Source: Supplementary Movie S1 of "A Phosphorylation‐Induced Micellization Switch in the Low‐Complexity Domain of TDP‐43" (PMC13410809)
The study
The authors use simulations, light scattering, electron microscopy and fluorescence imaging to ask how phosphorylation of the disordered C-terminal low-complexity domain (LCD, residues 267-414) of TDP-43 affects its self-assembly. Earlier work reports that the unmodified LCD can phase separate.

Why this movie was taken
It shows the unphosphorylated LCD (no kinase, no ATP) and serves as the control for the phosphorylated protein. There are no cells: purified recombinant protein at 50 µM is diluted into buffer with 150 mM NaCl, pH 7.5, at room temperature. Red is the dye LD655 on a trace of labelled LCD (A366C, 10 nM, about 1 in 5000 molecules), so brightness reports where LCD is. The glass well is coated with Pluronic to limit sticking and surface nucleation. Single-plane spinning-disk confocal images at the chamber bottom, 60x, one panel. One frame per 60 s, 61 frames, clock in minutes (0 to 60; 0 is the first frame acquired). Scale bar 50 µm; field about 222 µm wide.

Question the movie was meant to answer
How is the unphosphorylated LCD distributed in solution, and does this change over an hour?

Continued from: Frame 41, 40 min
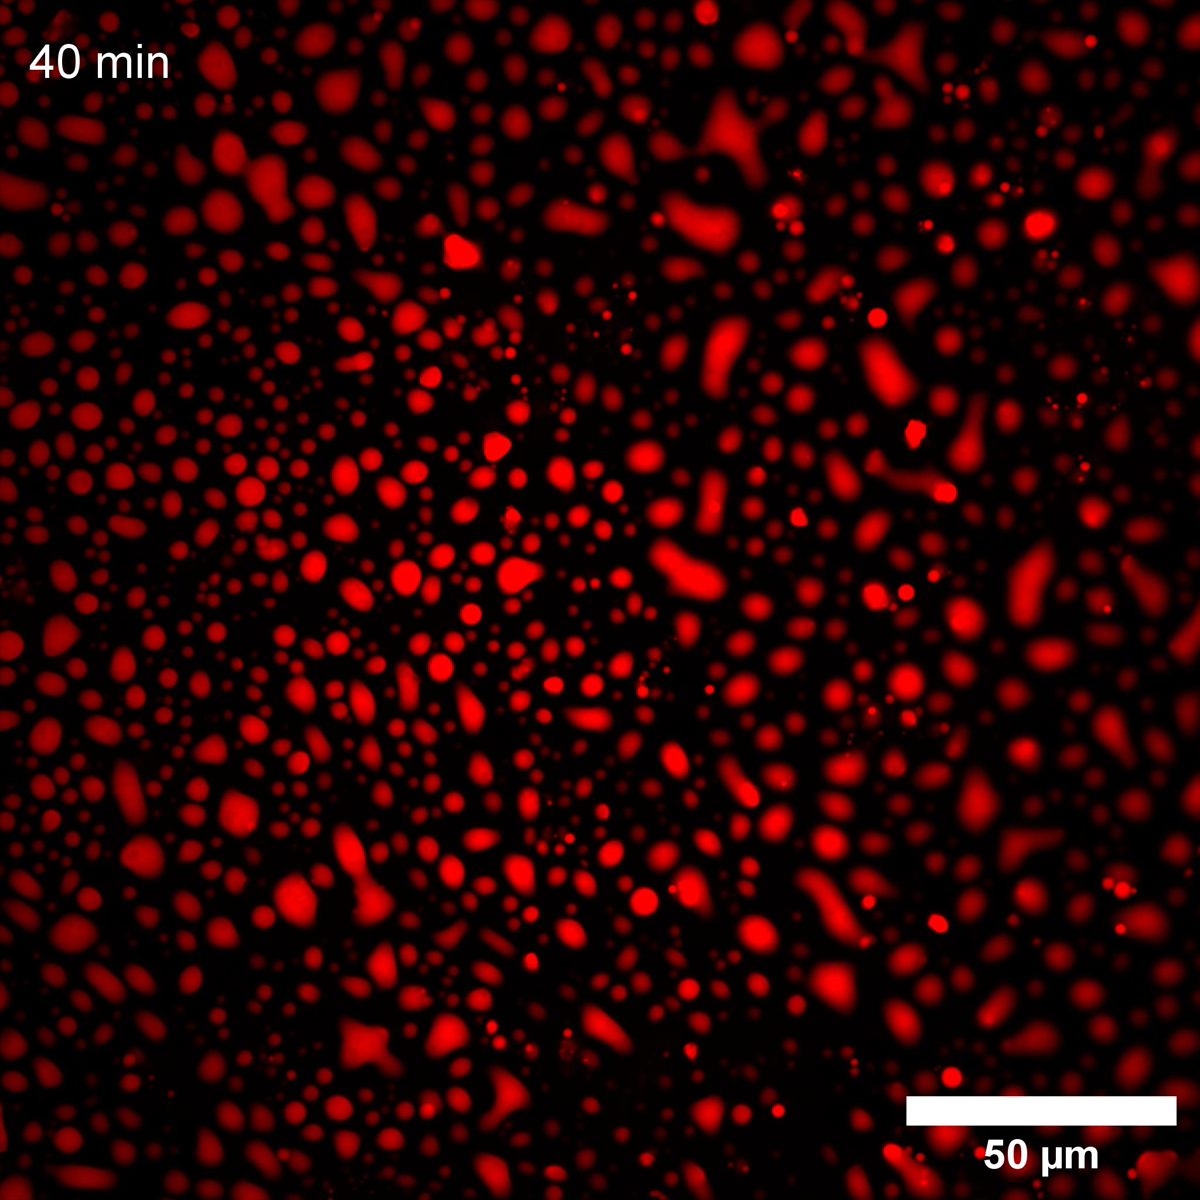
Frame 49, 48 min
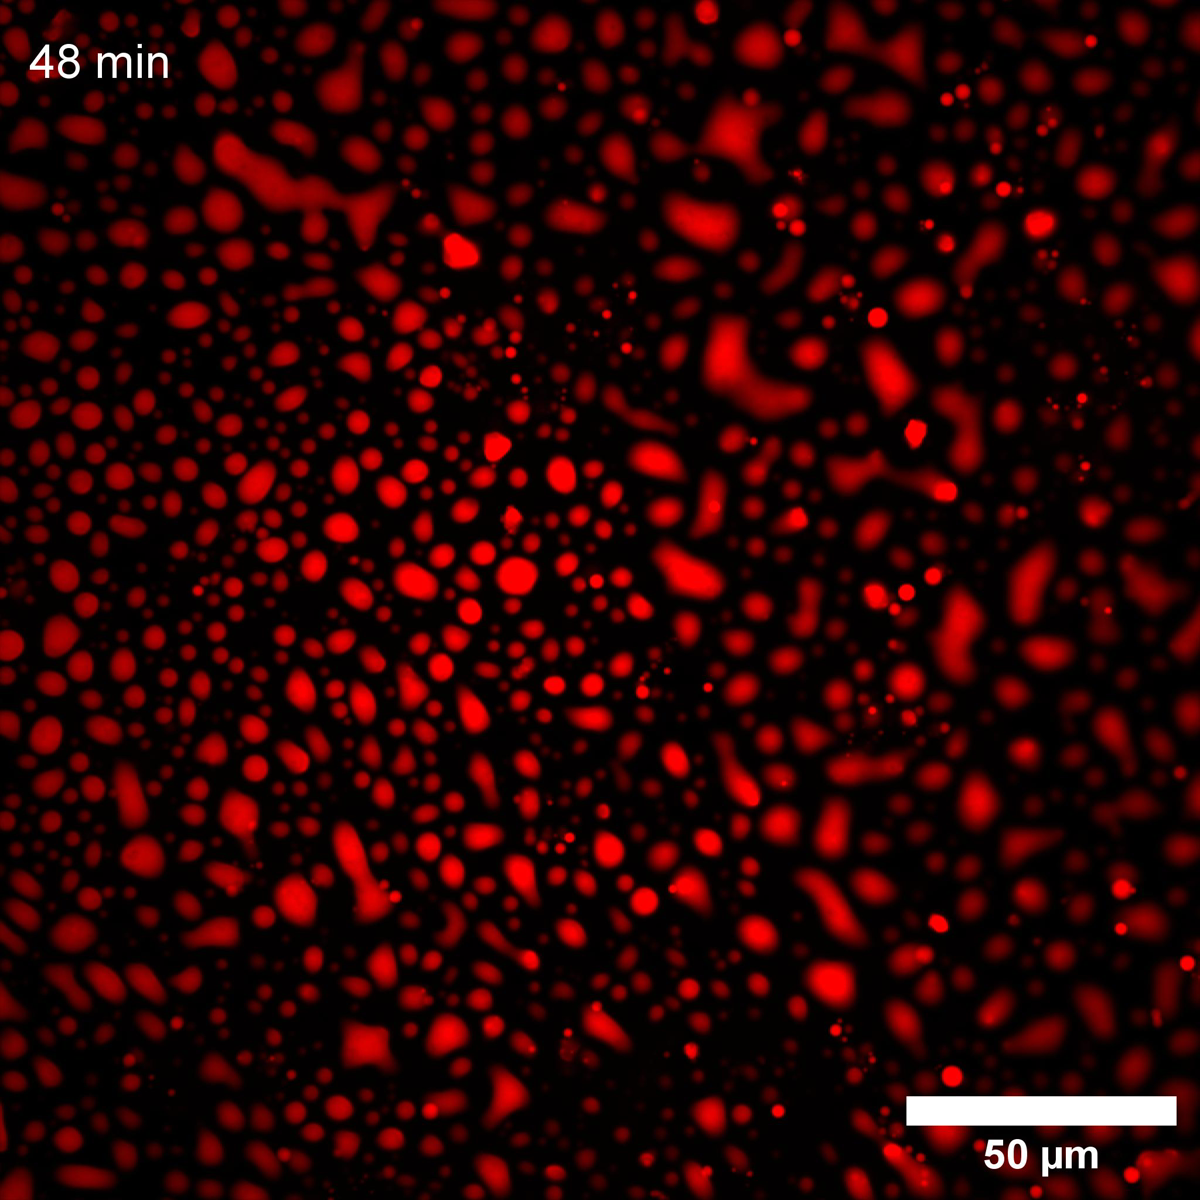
The LCD condensates keep coalescing, and the network-like shapes now come from chains of neighbours joining one after another. Near the upper edge, a condensate fuses with two neighbours by about 42 min, then links at 45 min to another older body that had itself just fused with a small neighbour, making an irregular strand about 35 µm long. A large rod likewise joins a neighbour that formed by fusion at about 42 min; a bright sphere sits in the gap at 46 min, and all three form an L by 47 min. Most mergers now add little new signal, so they mainly join material already on the floor.

The protein still flows within some older bodies. A pear-shaped condensate becomes nearly round by 42-43 min, the star-like one draws in its arms, and the dumbbell's waist fills. Surface tension is therefore still reshaping the dense phase, which argues against wholesale gelation.

Necks do not always fill within minutes: one thin bridge persists for all eight minutes, even as its far end takes in more material. Glass pinning could hold it, as could local stiffening. The bright angular bodies keep their corners and remain solid-like candidates, though a pinned liquid edge could look the same.

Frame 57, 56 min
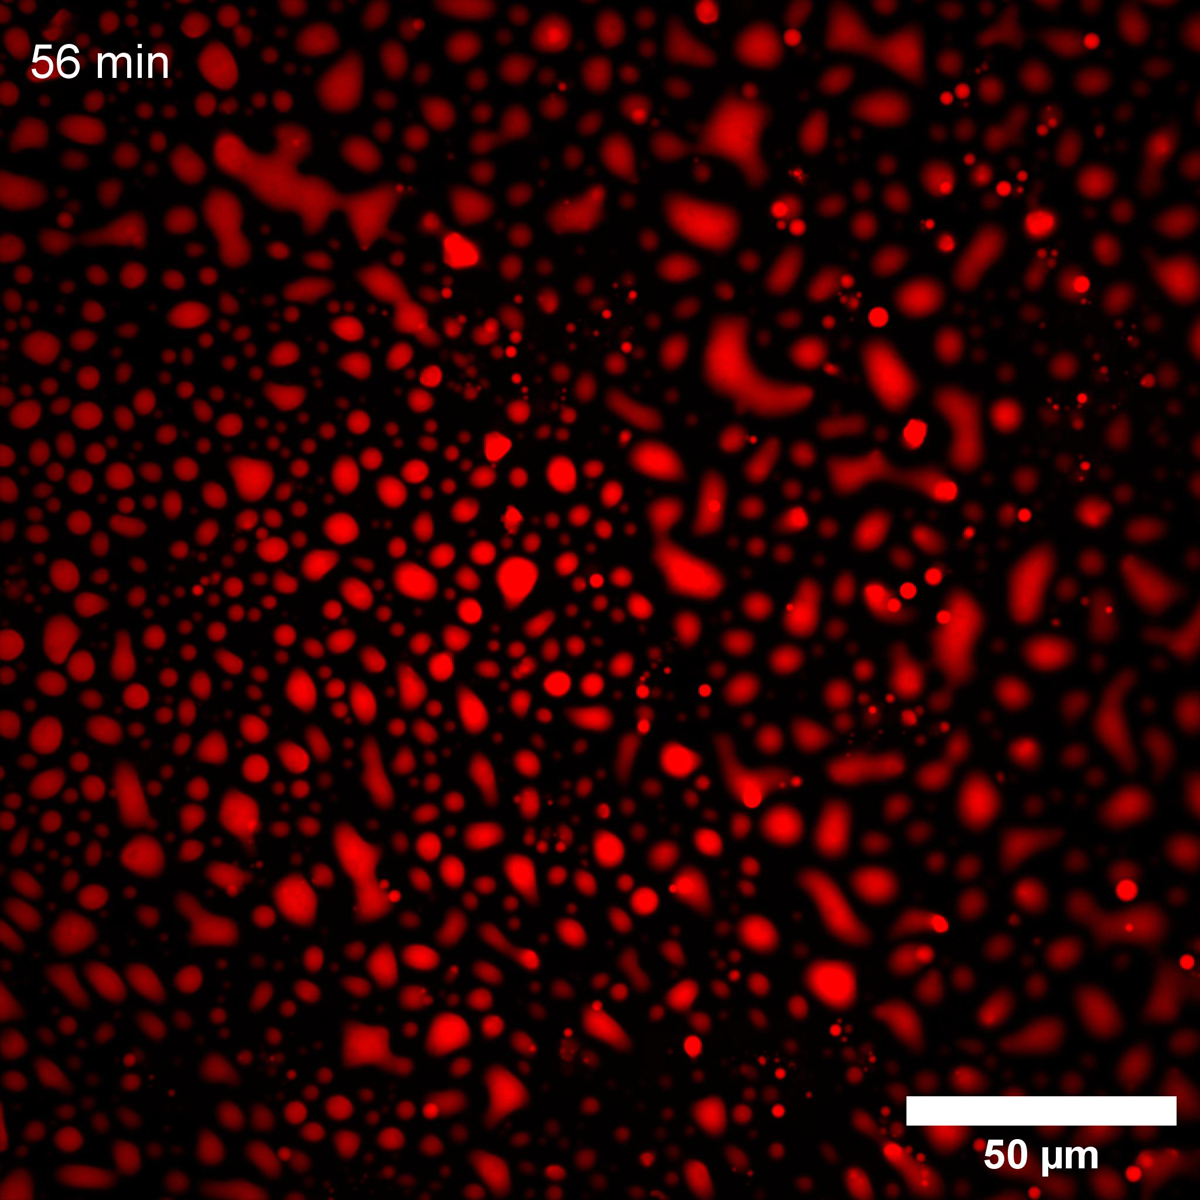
The LCD condensates are still liquid-like at 56 min, but fusion and reshaping depend on local contact. The clearest case is a bright sphere standing alone: it stays 1.6 µm wide, then jumps to 2.3 µm at 52 min, when a condensate seen nearby has vanished, and is already round. Fusion and rounding can therefore finish within a minute where the glass does not hold the drop. The L smooths into a crescent by about 50 min and then barely changes. The strand near the upper edge gains a side lobe and thickens. A rod takes in a neighbour by about 50 min and is still branched six minutes later, while a large round condensate becomes a teardrop by 54 min, probably through another merger.

Many isolated elongated bodies barely change, and the thin bridge has now lasted 16 minutes. I gave wetting too little weight: other work finds that protein droplets with very low surface tension spread on common surfaces (PMC10586374). The dim, irregular bodies may have spread on imperfectly passivated glass, partly below focus; blur has grown on one side, so focus explains part of their dimness. Adhesion could then hold non-round shapes without gelation, though local stiffening remains possible. Most bright angular bodies persist, still solid-like candidates only.

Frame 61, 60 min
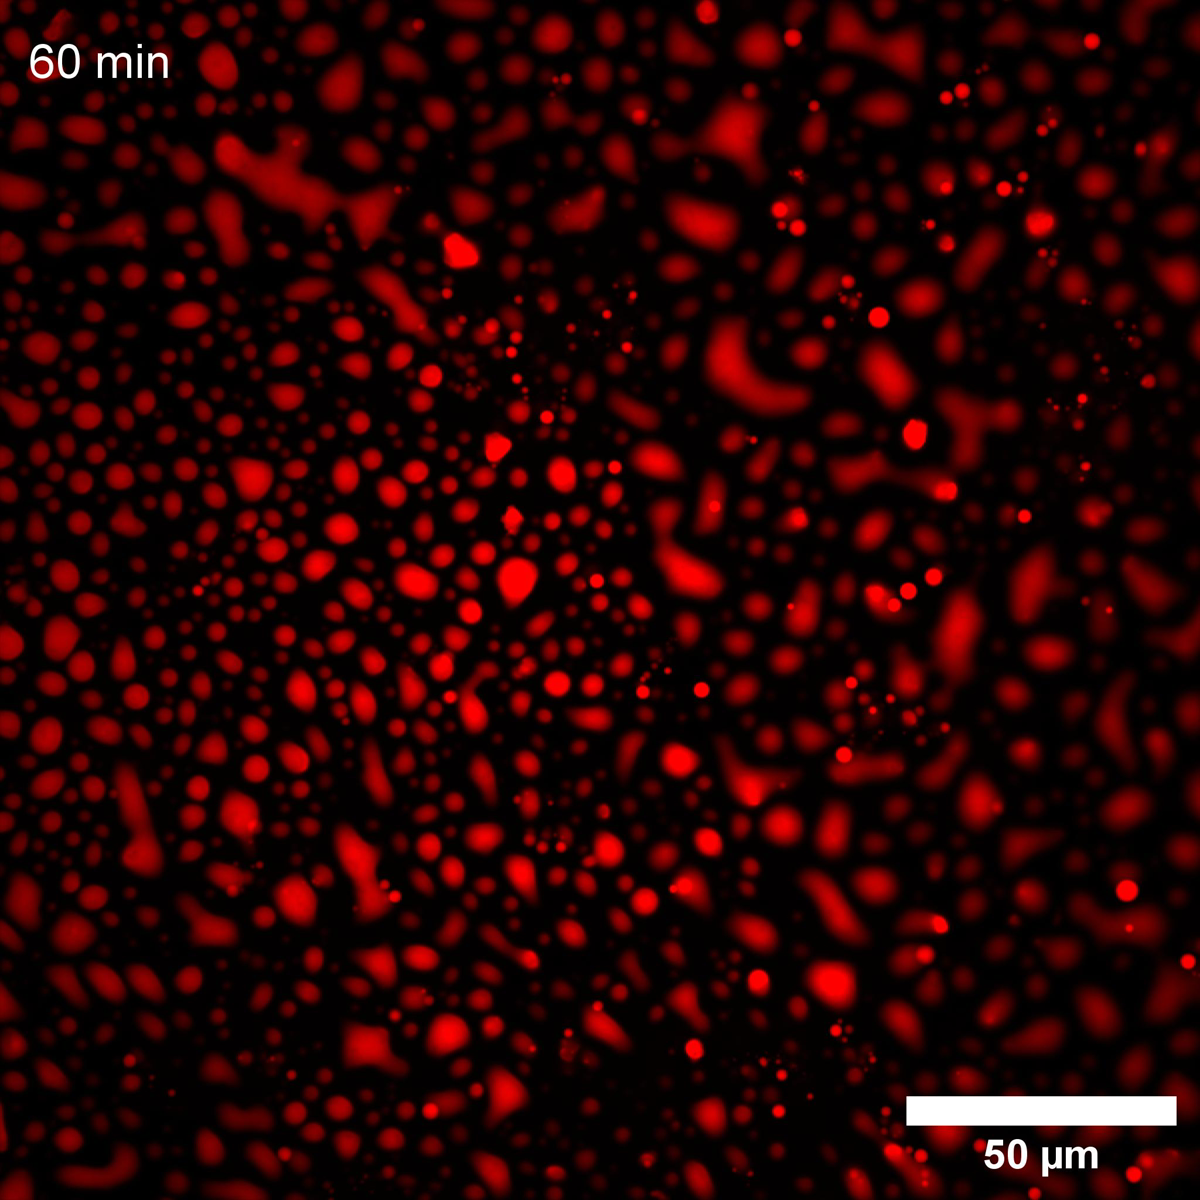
The LCD condensates are still merging and taking in new material at 60 min, so the system has neither gelled wholesale nor reached a steady arrangement, though joining is down to about five events per minute, a third of its peak. A curved body and its round neighbour join at 57 min into a T that has barely relaxed by 60. Elsewhere a rod and a round condensate become one club-shaped body at 57 min.

In contrast, the lone bright sphere jumps again at 57 min, to 2.8 µm, and is round in that same frame, so the protein still fuses and rounds within a minute where it is not held. A small bright sphere at the edge of a large elongated body is gone a minute later, and another softens into the spread body beneath it. Both were probably absorbed, which suggests that bright spheres and dim bodies share the same liquid, differing mainly in how far they have wetted the glass. New spheres still appear, probably by settling.

The thin bridge and several angular bodies persist, so pinning or local solidification remains possible. Over the hour, the unphosphorylated LCD stays demixed and coarsens mainly by settling and coalescence, the baseline for judging phosphorylation; fluidity itself would need a test such as photobleaching recovery.

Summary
The TDP-43 LCD separates into dense condensates and a dilute phase, probably because many weak, brief contacts between its disordered chains outweigh the entropy of mixing. It had already demixed at 0 min, mostly into round bodies 1-3 µm across, so nucleation was not filmed. Their number peaked at roughly 1250 near 16 min, then fell to about 800 by 60 min. Newcomers appeared at nearly full size in empty spots, while undisturbed ones kept their diameter to within about 3%, which favours settling over growth or ripening. Crowded neighbours coalesce, often when a newcomer appears in the gap: a crescent formed at 15-16 min and was nearly round by 23-24 min, as expected of a viscous liquid under surface tension. Joining peaked at about 15 events per minute between 16 and 32 min, outpaced rounding and left rods, dumbbells and branched bodies. A strand about 35 µm long had formed by 45 min. An L formed by 47 min and smoothed into a crescent by 50 min. A lone sphere grew in two jumps at 52 and 57 min and was round within a minute each time, so the liquid had not stiffened throughout. Isolated elongated bodies on the floor barely changed after 48 min, perhaps because glass adhesion pinned their edges.

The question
The unphosphorylated LCD is concentrated in many micrometre-scale condensates throughout the hour, within a nearly dark dilute phase (0 min frame). Its distribution changes: coverage of the floor rises from about 5% to 23% between 0 and 32 min and then stays near 24%, while condensates become fewer, larger and less round through coalescence (32, 48 and 60 min frames). The movie answers clearly that the LCD is condensed and that its arrangement at the floor changes; in the paper's matching movie the phosphorylated LCD gives an even signal without condensates. It only partly answers for the whole solution, because one plane at the bottom mixes settling with assembly, and shifting focus and a background at display black prevent measuring the condensed fraction. Fusion supports liquid-like behaviour, but does not exclude partial stiffening.

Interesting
First, small bright spheres sit beside dim, spread bodies, and some seem to be absorbed by them. They may be one liquid at different stages of wetting the glass (moderately confident): a free sphere rounds within a minute, while spread bodies stay elongated, although growing blur on one side exaggerates the dimness. Z-stacks and wells with different coatings would test this.

Second, several bright angular or ragged bodies keep their outlines for many minutes while neighbours flow. One that appeared at 33 min took in a neighbour by 37 min and then kept its shape to 60 min; a hollow cluster filled its gap at about 29 min without moving its outer edge. They could be solid or seeded frameworks coated by liquid, or pinned liquid (low confidence). Photobleaching recovery, 1,6-hexanediol, and thioflavin T or electron microscopy would help to distinguish these.

Third, groups of tiny spheres persist close together, in otherwise sparse patches of floor; one group is present from 8 to 60 min. Some members fuse or enlarge while others stay separate, so their surfaces do not simply resist fusion; local coating defects could anchor them apart. Pushing pairs together with optical tweezers, and mapping the coating with labelled Pluronic, would test this.

